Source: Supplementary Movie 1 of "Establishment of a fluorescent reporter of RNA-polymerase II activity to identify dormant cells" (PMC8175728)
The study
The authors build a two-colour live reporter, OSCAR, for the kinase CDK9, which phosphorylates RNA polymerase II during active transcription, and test it in mouse small intestine and in cultured cells.

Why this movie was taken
It is part of the first tests of the reporter in living tissue culture. Mouse small intestinal crypt organoids (from wild-type C57BL/6 mice) were infected with OSCAR lentivirus, embedded in Matrigel and filmed after plating. Top panel: merged fluorescence; bottom panel: brightfield of the same field. Red is mCherry, the expression reference. Green is VeN90, a nuclear-targeted Venus carrying a CDK9 target peptide and designed to dim when phosphorylated. Both come from one mRNA. By design, a high green-to-red ratio indicates low CDK9 activity, a low ratio high activity; yellow means both colours are present. Viral expression can vary between cells. The movie has 102 frames; no clock or scale bar is visible in the frames supplied, and the frame interval is not stated.

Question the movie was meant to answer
How do the green and red signals, and their ratio, vary over time and between regions of an organoid in culture?

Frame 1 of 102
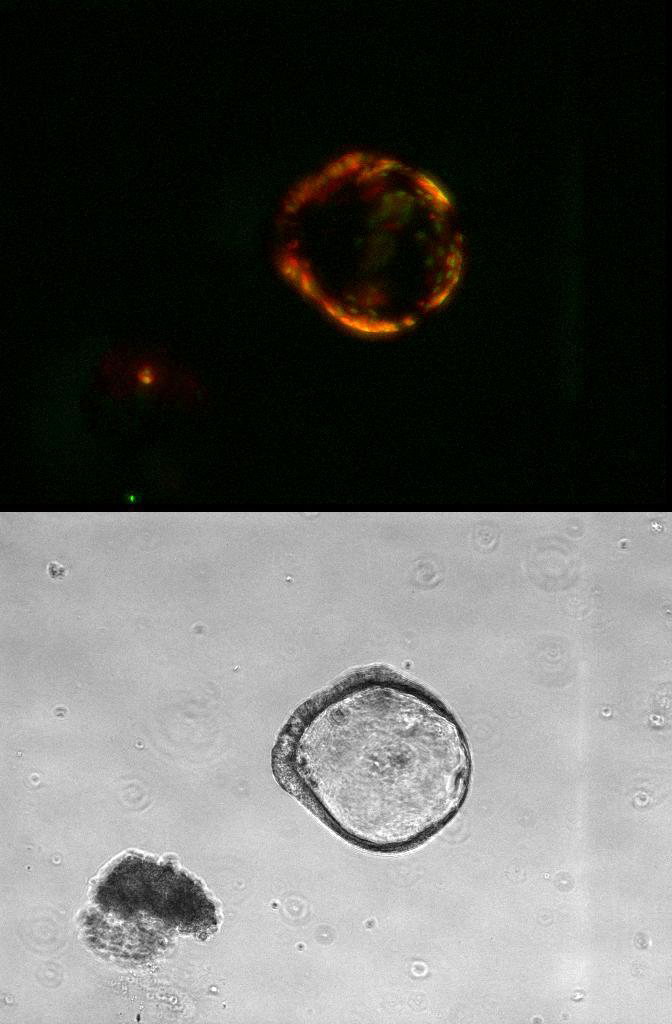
The mouse intestinal organoid is a closed, single-layered epithelium around a fluid-filled lumen, with its basal side facing the Matrigel. In such cultures, Wnt- and Notch-supported stem cells divide in crypt-like buds beside Paneth cells, while their progeny differentiate in the villus-like wall and are shed into the lumen. OSCAR asks how CDK9 activity, and so transcriptional drive, differs among these cells: mCherry reports expression, and VeN90 should dim where CDK9 phosphorylates it.

The larger organoid is now an inflated cyst with an intact wall. Its epithelium is thick and bulging on one flank and thin elsewhere, so the cells there are probably taller and may be starting a bud; no marker confirms stem or Paneth cells. Most of the wall expresses the reporter, unevenly. mCherry dominates much of the thick flank, while VeN90 is relatively stronger in compact, probably nuclear spots along the opposite thin wall, consistent with lower CDK9 activity there. Fainter VeN90-rich patches over the lumen could be out-of-focus wall cells or autofluorescent shed material. The neighbouring dense, ragged clump has little signal beyond one bright spot, so it may be poorly infected or dying. One frame cannot separate stable regional differences from transient ones.

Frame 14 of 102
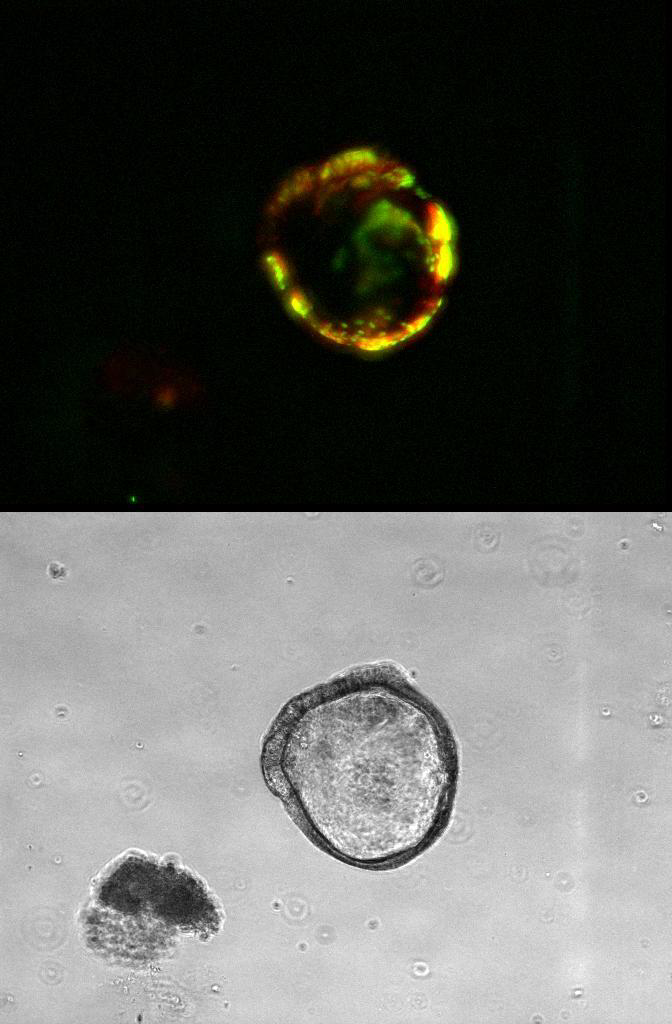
The organoid inflates, abruptly deflates and partly refills, while its reporter balance shifts toward VeN90. Its projected area grows by about a quarter by frame 7, probably as the epithelium secretes ions and water follows, then falls about 15% within one frame. So sudden a collapse fits a brief leak through the overstretched wall, the cause proposed for similar size oscillations in other epithelial organoids (PMC7903752), although no tear or discharge is visible. The cyst regains nearly half the lost area by frame 11, as if resealed, then slowly shrinks. The formerly thin flank thickens with the collapse, its cells probably regaining height as stretch eases.

VeN90 relative to mCherry rises about 1.6- to 2.8-fold in every sector of the wall by frame 9, then nearly levels off. Most of the rise comes before the collapse, so tighter packing is not its cause, and total mCherry increases rather than fades, so neither is mCherry bleaching. Lower CDK9 activity could explain it, but so fast and general a shift also fits unequal reporter accumulation or Venus responding as the culture settles after plating. mCherry-rich stretches persist beside two bright VeN90 clusters on the thickening flank, so the balance stays uneven. The upper part of the originally thick flank has also gained VeN90, so its earlier mCherry dominance was partly transient.

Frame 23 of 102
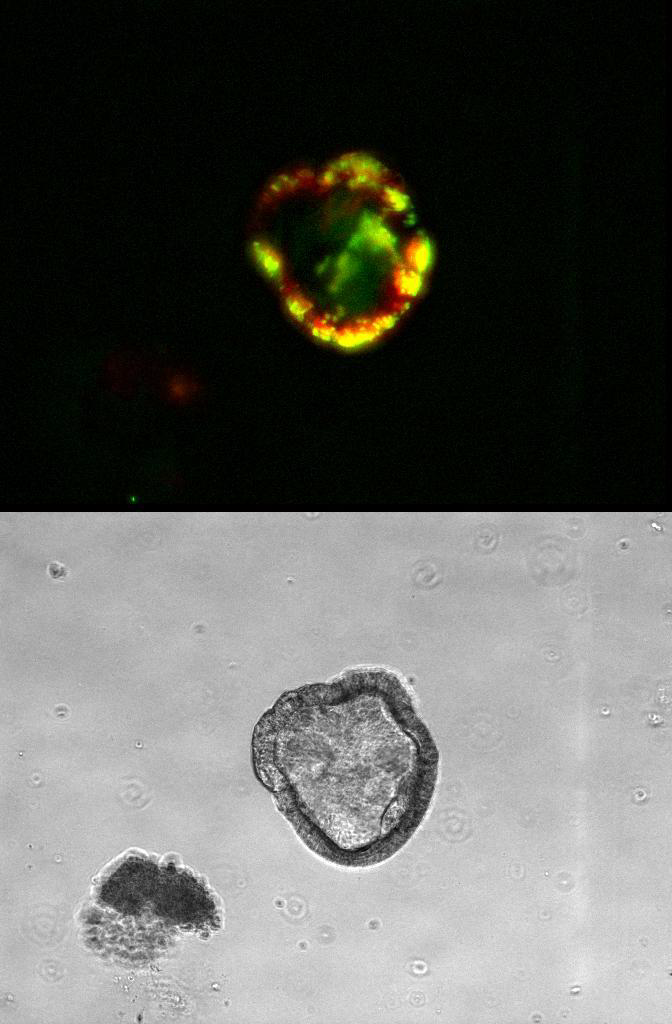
The organoid deflates gradually until about frame 19 and its epithelium is now remodelling: the outer size then holds nearly steady while the lumen turns angular and the wall thickens nearly all round, so previously stretched cells are probably becoming columnar again. The outer surface notches between two bulges on the originally thick flank. This could be early budding or buckling of excess epithelium; in other mouse intestinal organoids, lumen volume loss helps crypts bud (PMC11999871). No further sudden collapse occurs. The neighbouring clump barely changes shape, but its one reporter spot has lost more than half its brightness since the start, consistent with a failing or defocused cell.

Around most of the wall, VeN90-rich spots lie toward the basal side and mCherry toward the lumen, most clearly in the taller lower wall, fitting basal nuclei beneath apical cytoplasm if mCherry is not confined to nuclei. This corrects my earlier reading: some mCherry-rich areas may be cytoplasm rather than cells with high CDK9 activity, so the ratio is best compared within nuclei. VeN90-rich spots also become clearer in both bulges. The patch over the lumen brightens and compacts, perhaps because its contents concentrate, so it is weak evidence for CDK9 change.

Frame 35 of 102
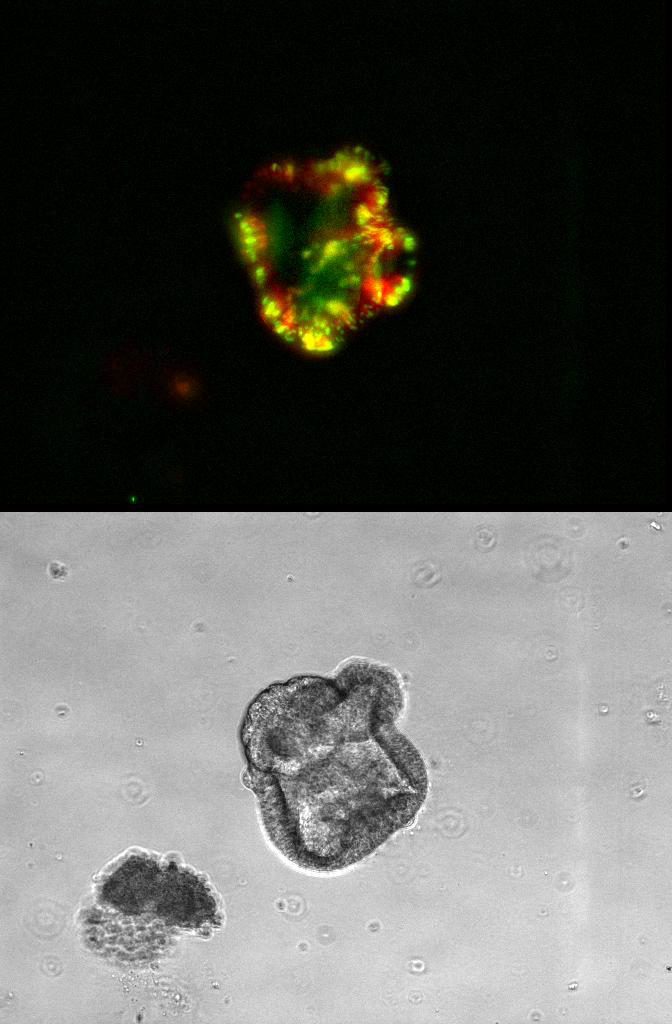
The organoid has gone from a shrinking cyst to a folded, lobed epithelium, slowly at first and faster from about frame 29. The notch beside the upper bulge deepens until the bulge stands out as a bud-like lobe, and a crease separates a thin-walled lobe from the lower chamber. In other intestinal organoids, actomyosin-driven cell shape change and lumen volume loss together drive such folding. Here it could be crypt budding or buckling of excess wall, since no stem or Paneth marker is shown.

Along the indented flank, reporter-positive cells crowd and fan around the fold, with mCherry inward and VeN90-rich spots outward, supporting basal nuclei. The patch over the lumen breaks into nucleus-sized spots, some merging with this fold, so it was probably partly out-of-focus wall rather than only luminal contents, as I had suggested.

Large VeN90 clusters also separate into smaller spots, probably through cell rearrangement or focus. No uniform ratio shift is evident, so folding alone does not demonstrate changed CDK9 activity.

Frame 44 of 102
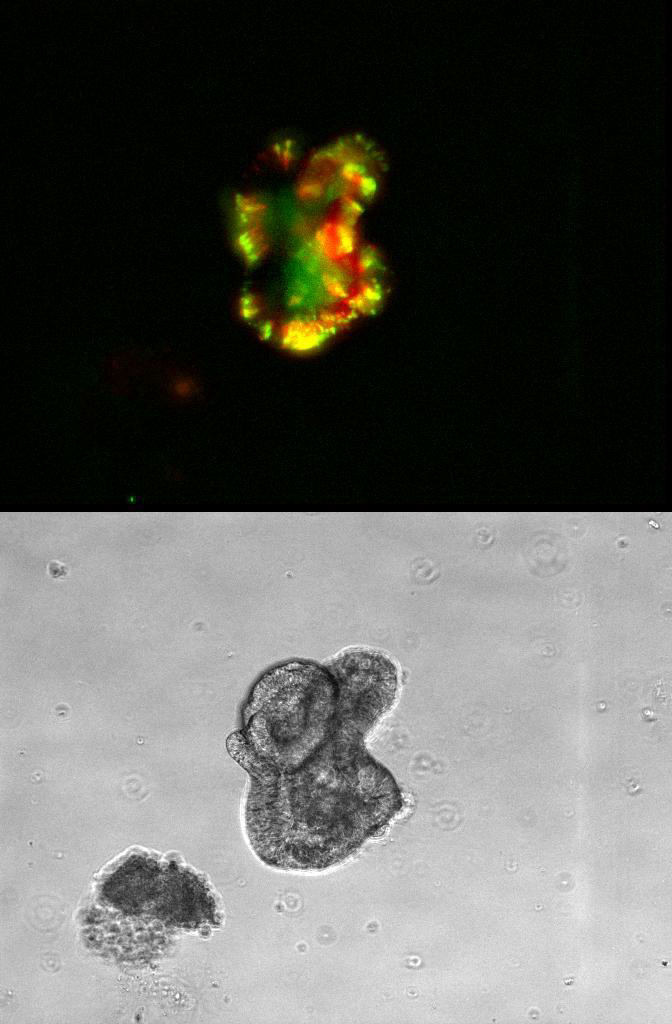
The organoid's folds now close into distinct lobes: a rounded upper chamber, the bud-like lobe beside it and a compact lower chamber. The waist deepens most after frame 39, while the lower lumen darkens and loses its clear outline as the wall thickens inward. Apical or basal actomyosin tension with continued fluid loss could do this; crypt identity remains unproven. A small bulge also grows at the opposite crease, perhaps a mini-bud or squeezed-out cells. On the lower chamber's pointed, indented flank, a first plume of debris or loose cells gathers outside the wall at frames 43–44.

VeN90-rich spots in the side wall become radial streaks, as expected if nuclei elongate in tall, crowded columnar cells. At the waist, mCherry-rich material gathers into a bright mass, probably stacked apical cytoplasm, so it need not mean higher CDK9 activity.

The central VeN90-channel signal turns into a diffuse glow with little mCherry, peaks near frames 41–42, then loses about three quarters of its strength by frame 44. This revives concentrated autofluorescent luminal contents as an explanation, alongside the out-of-focus wall I favoured earlier. Its fast loss, just as the debris appears, suggests that contents are squeezed away or leak through the flank, though no opening is visible. Neither source is a reliable CDK9 readout.

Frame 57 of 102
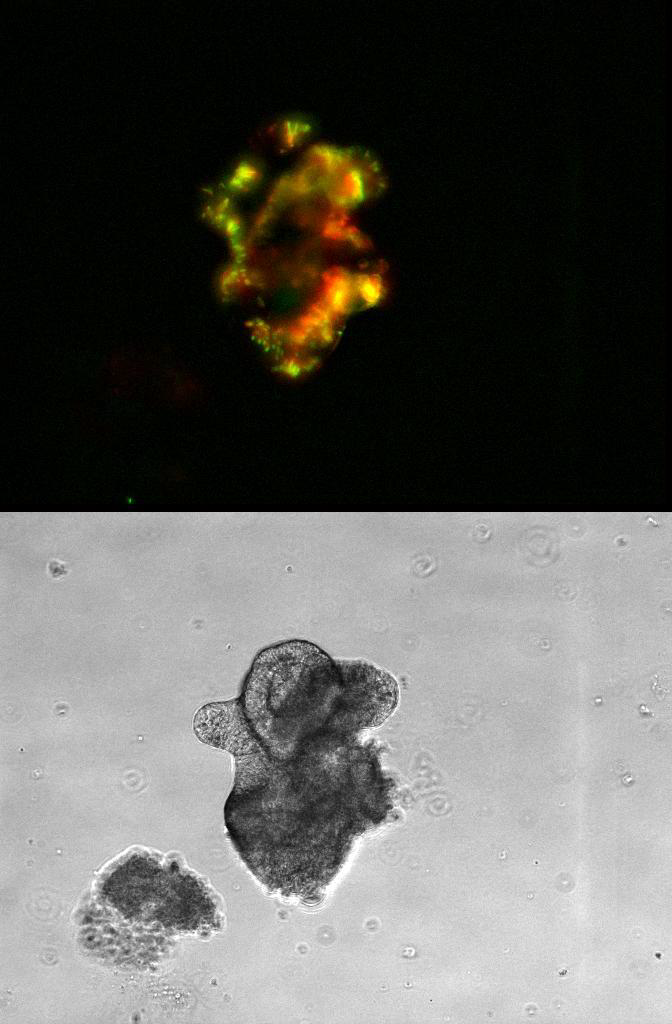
The organoid pushes out a real side bud while its lower chamber contracts and begins shedding. The small bulge at the crease grows fastest through about frame 51, keeping a smooth wall and a broad base and containing VeN90-rich, probably nuclear spots. It is therefore an epithelial outpocketing, not the squeezed-out cells I had allowed for, although its crypt identity remains unknown.

The lower chamber turns dense and pointed, hiding its lumen. Its indented flank turns dark and ragged from about frame 50 and carries rounded, loosened cells by frames 53–57, probably extruding or dying under strong contraction. The diffuse central VeN90-channel glow is mostly gone by frame 47, so luminal material has moved, dispersed or escaped; rupture is possible, but no opening is visible.

The lower chamber shifts toward mCherry, its VeN90-to-mCherry ratio falling by about a third, while the upper lobe changes little, so the regions diverge. Through about frame 53 VeN90 falls there while mCherry holds steady, so the shift is not simply brighter mCherry. Higher CDK9 activity could explain this, but so could lost VeN90 haze, a changed mix of nuclei and cytoplasm in focus, or stressed cells acidifying, since Venus is more acid-sensitive than mCherry.

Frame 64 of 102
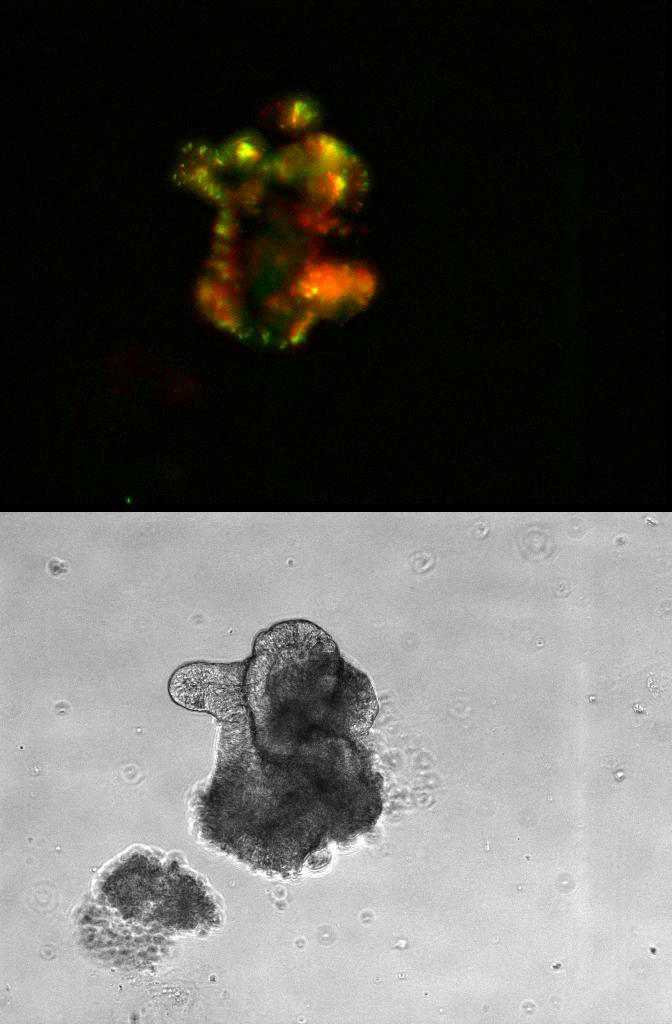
The organoid is splitting into two behaviours: its upper epithelium keeps building buds while its lower chamber rounds up and frays. The side bud lengthens steadily into a smooth stalk with a rounded tip, and the upper lobe's wall becomes thick and radially striated, as tall columnar cells would look. This strengthens the case for crypt-like budding over passive buckling, though cell identity is still unmarked. Discrete VeN90-rich spots ring the bud tip, fitting basal nuclei with relatively low CDK9 activity.

The lower chamber shortens and broadens, and its smooth outer flank turns ragged by about frame 61. A blister-like body appears at its base and loose cells persist beside the indented flank, so extrusion or death is probably spreading.

There, the bright lobe shifts further toward mCherry from about frame 61, but VeN90-rich spots remain along the base. The change is therefore local; CDK9 activation, stress acidification or defocused cytoplasm could all produce it.

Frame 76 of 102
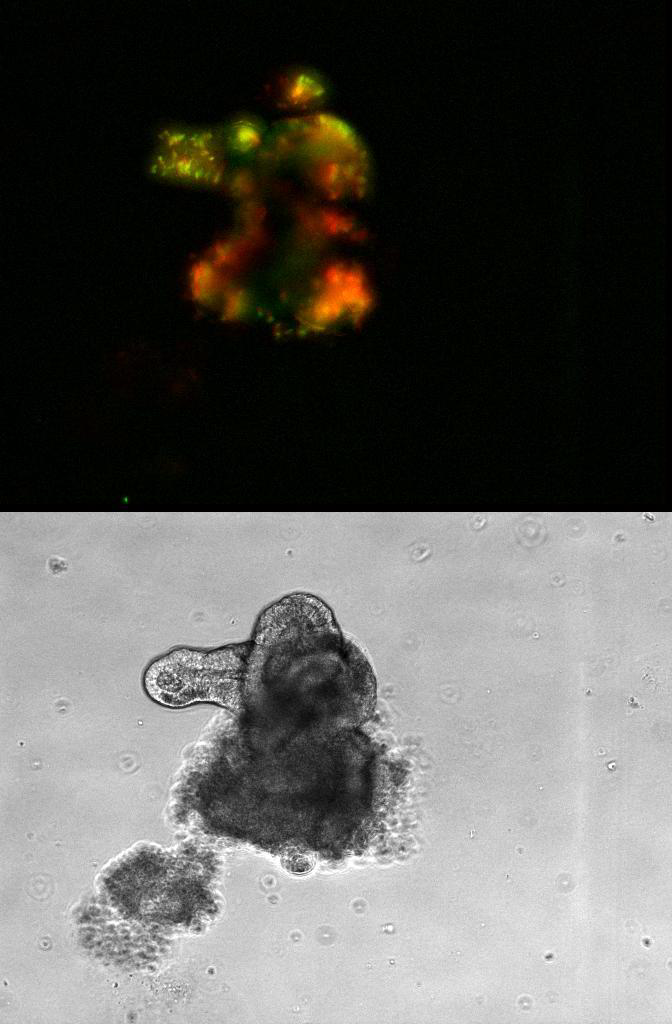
The organoid's two halves now diverge clearly: the side bud matures into a crypt-like tube while the lower chamber sheds cells. The bud lengthens steadily, and a narrow central line, probably its lumen, becomes clear by about frames 69–72 between two walls of columnar cells. This strengthens the case for true budding. More VeN90-rich spots fill the bud, probably nuclei brought in by division, migration or better focus. The upper chamber's apex also rises into a broad, smooth dome, perhaps a second bud.

Below, a collar of rounded cells thickens on the indented flank, then spreads along the opposite side and reaches the neighbouring clump by about frames 73–74. These loose cells carry almost no reporter signal, as expected if dying cells leak protein, although they could be uninfected.

The side wall loses its VeN90-rich streaks and turns mCherry-dominated by frames 72–74, then dims. Stress can release active CDK9 from its inhibitory complex (PMC8257543), but dying cells usually lose transcription, which should raise VeN90; acid quenching, or lost or defocused nuclei, is therefore at least as plausible. The upper lobe stays mixed.

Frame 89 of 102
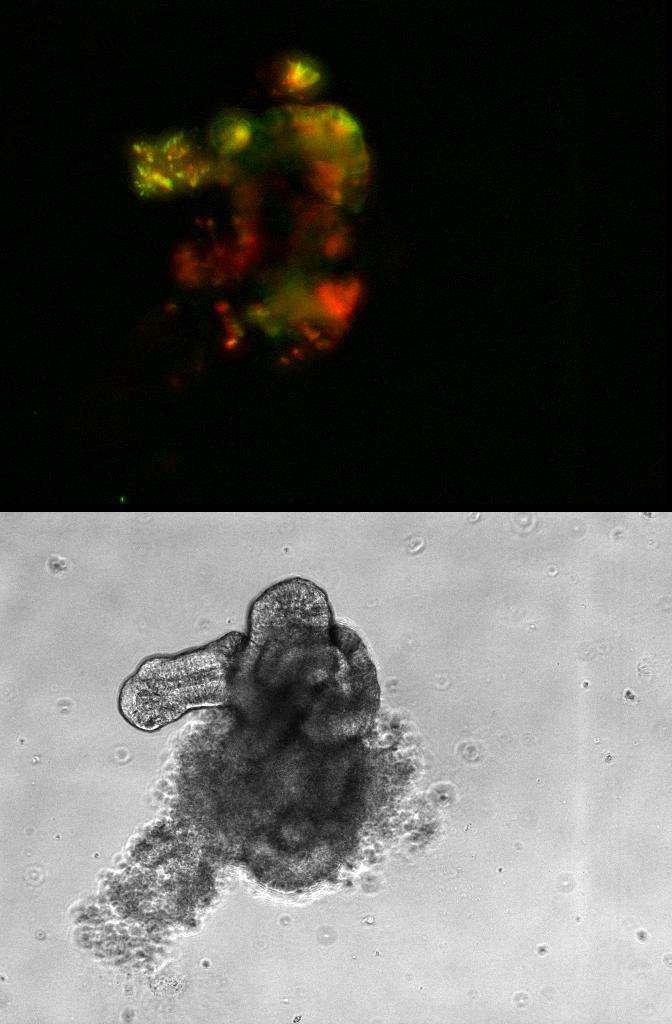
The organoid's lower chamber now partly falls apart while its budding half stays intact. On the flank facing the neighbouring clump, the dense tissue loosens into rounded cells from about frame 80 and merges with the clump by frames 87–89, as expected if dying cells lose their junctions; the collar on the indented flank also widens. The reporter-bearing mass beside the clump fragments into dimmer patches and scattered mCherry-rich spots, so some shed cells or debris now retain mCherry. Preferential loss or acid quenching of Venus could produce this without high CDK9 activity.

A broad, smooth lobe takes the place of the blister at the base within about one frame, at frame 81, so the blister may have been absorbed into living wall or hidden by tissue bulging past it. Diffuse VeN90 strengthens there late, beside a patch that grows steadily more mCherry-dominated, but opposite CDK9 changes cannot be separated from tissue changing depth.

The side bud lengthens modestly, keeps its central lumen and gains a shallow notch near its tip by frames 86–88. Its spots become more mixed as mCherry strengthens, perhaps from reporter accumulation or rising CDK9 activity. The dome on the upper chamber narrows into a second, smooth-walled bud, while a curled lobe becomes visible beside it.

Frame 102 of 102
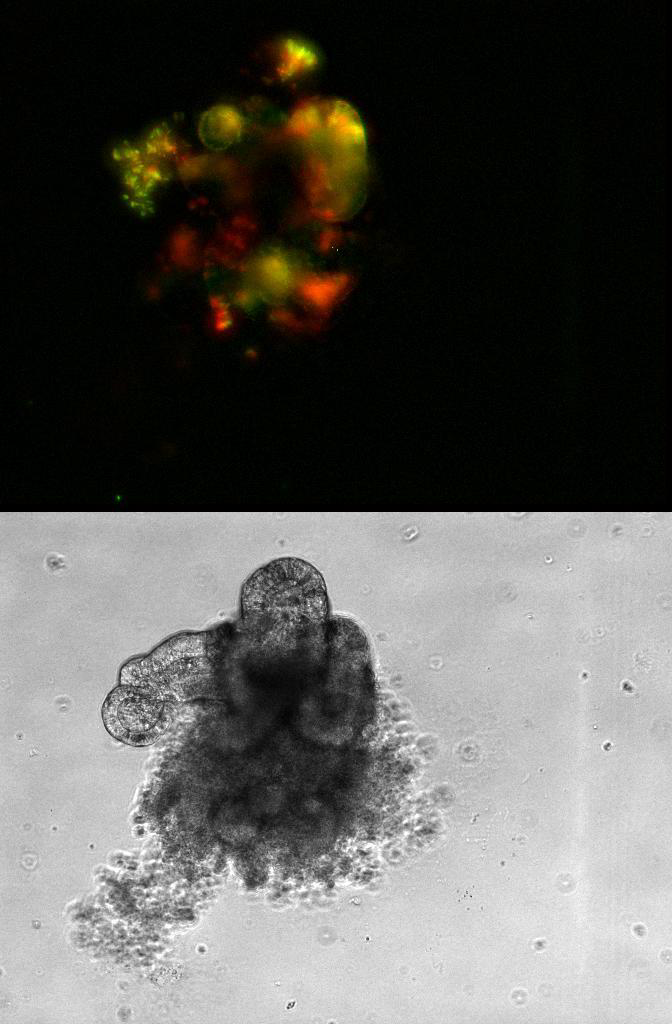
The organoid keeps building two buds while its lower chamber's surface disintegrates. The side bud's tip bends, and the notch behind it deepens from about frame 93 until a rounded bulb with its own circular central profile stands out by frames 98–102, probably lumen ringed by columnar cells. The bud may be branching or just curving; in other mouse intestinal organoids, branches form by fission as well as budding (PMC4922642). The upper chamber's bud lengthens fastest between about frames 90 and 99 into a thick, striated column. A small bulge at the side bud's base shows a ring-shaped, mixed reporter profile, perhaps another outpocketing out of focus.

The side bud's tip stays rich in VeN90 spots while its shaft becomes more mCherry-rich, so the contrast widens during this interval. Lower CDK9 activity at the tip fits, though no marker identifies those cells and the shaft is partly blurred.

The basal lobe loses its smooth rim to rounded cells by frames 93–102. Inside, rounded profiles become clearer where the VeN90 haze gains mCherry and becomes mixed, which favours surviving tissue coming into focus over reduced CDK9 activity. The upper lobe opposite the side bud brightens in both reporters at an unchanged ratio, so expression or focus changed there rather than the CDK9 readout.

The organoid thus ends with lasting regional differences in ratio, but depth and dying cells confound them as CDK9 readouts.

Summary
The organoid is a closed epithelium around a fluid-filled lumen, and its shape depends on luminal pressure, cell contractility and growth. With no clock, times are frame numbers. It inflates by about a quarter in projected area until frame 7, loses about 15% in a single frame, partly refills by frame 11 and then deflates slowly to about frame 19 as its wall thickens, probably because stretched cells regain columnar height. It folds into lobes by frames 29–44. A side bud grows out by frame 57, becomes a crypt-like tube with a probable narrow lumen by about frame 70, and bends or branches into a rounded bulb by frames 93–102. A second bud rises from the upper chamber from about frame 76. The lower chamber contracts, shows the first debris outside its indented flank at frames 43–44, frays by frame 57 and is wrapped in loose, rounded, probably dying cells by frame 76; this collar meets the neighbouring clump at about frame 74.

OSCAR reports CDK9 activity through VeN90 relative to mCherry. The ratio rises in every sector of the wall, mostly by frame 9. Later, the side bud retains VeN90-rich, probably nuclear spots, while much of the lower chamber becomes mCherry-dominated (frames 44–76). Haze there turns mixed late, probably as tissue changes depth.

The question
The movie answers this partly. The ratio clearly varies in time and place: it about doubles overall by frame 9 and then levels off, and regions diverge from about frame 47. At frame 102 the ratio of displayed signals is about 1.0 at the side bud's tip, 0.7 in its shaft and 0.3 in an mCherry-rich patch of the lower chamber. Taken at face value, CDK9 activity is lower at the bud tip and higher in the lower chamber.

That reading is not secure. mCherry bleaching does not explain the early rise, because total mCherry increases. Unequal reporter accumulation, pH effects on Venus, cytoplasmic mCherry, focal depth and display saturation in the brightest patches could each shift the ratio. Without nuclear segmentation, cell markers or CDK9 inhibition, the movie shows ratio heterogeneity, not its cause.

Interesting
1. An abrupt collapse, slow deflation and wall thickening precede folding and bud outgrowth (frames 8–57). Falling lumen pressure may permit budding, as reported in other mouse intestinal organoids (PMC11999871), and a brief leak may start it. I am confident of the order, not of causation. Re-inflating the lumen with forskolin, inhibiting myosin, or following a luminal dextran tracer through the collapse would test it.

2. The side bud is nearly uniform in ratio at frame 76, but by frame 102 its tip is clearly richer in VeN90 than its shaft. Some tip cells might have low transcriptional drive, but position, focus and mosaic infection could mimic this. My confidence is low to moderate. Confocal nuclear ratios with Lgr5, lysozyme and Ser2-phosphorylated polymerase staining, plus CDK9 inhibition and a non-phosphorylatable control, would test it.

3. Debris appears outside the lower chamber at frames 43–44, just as the VeN90-channel glow over the lumen loses most of its strength, and rounded cells gather there until frame 102, although healthy intestine sheds into the lumen; the buds stay smooth. This could mean wall rupture, basal extrusion or local loss of matrix support. I am sure of the collar and of the coincidence, not of its origin or of death. Caspase-3 and viability dyes, a luminal dextran tracer and laminin or polarity staining would discriminate.

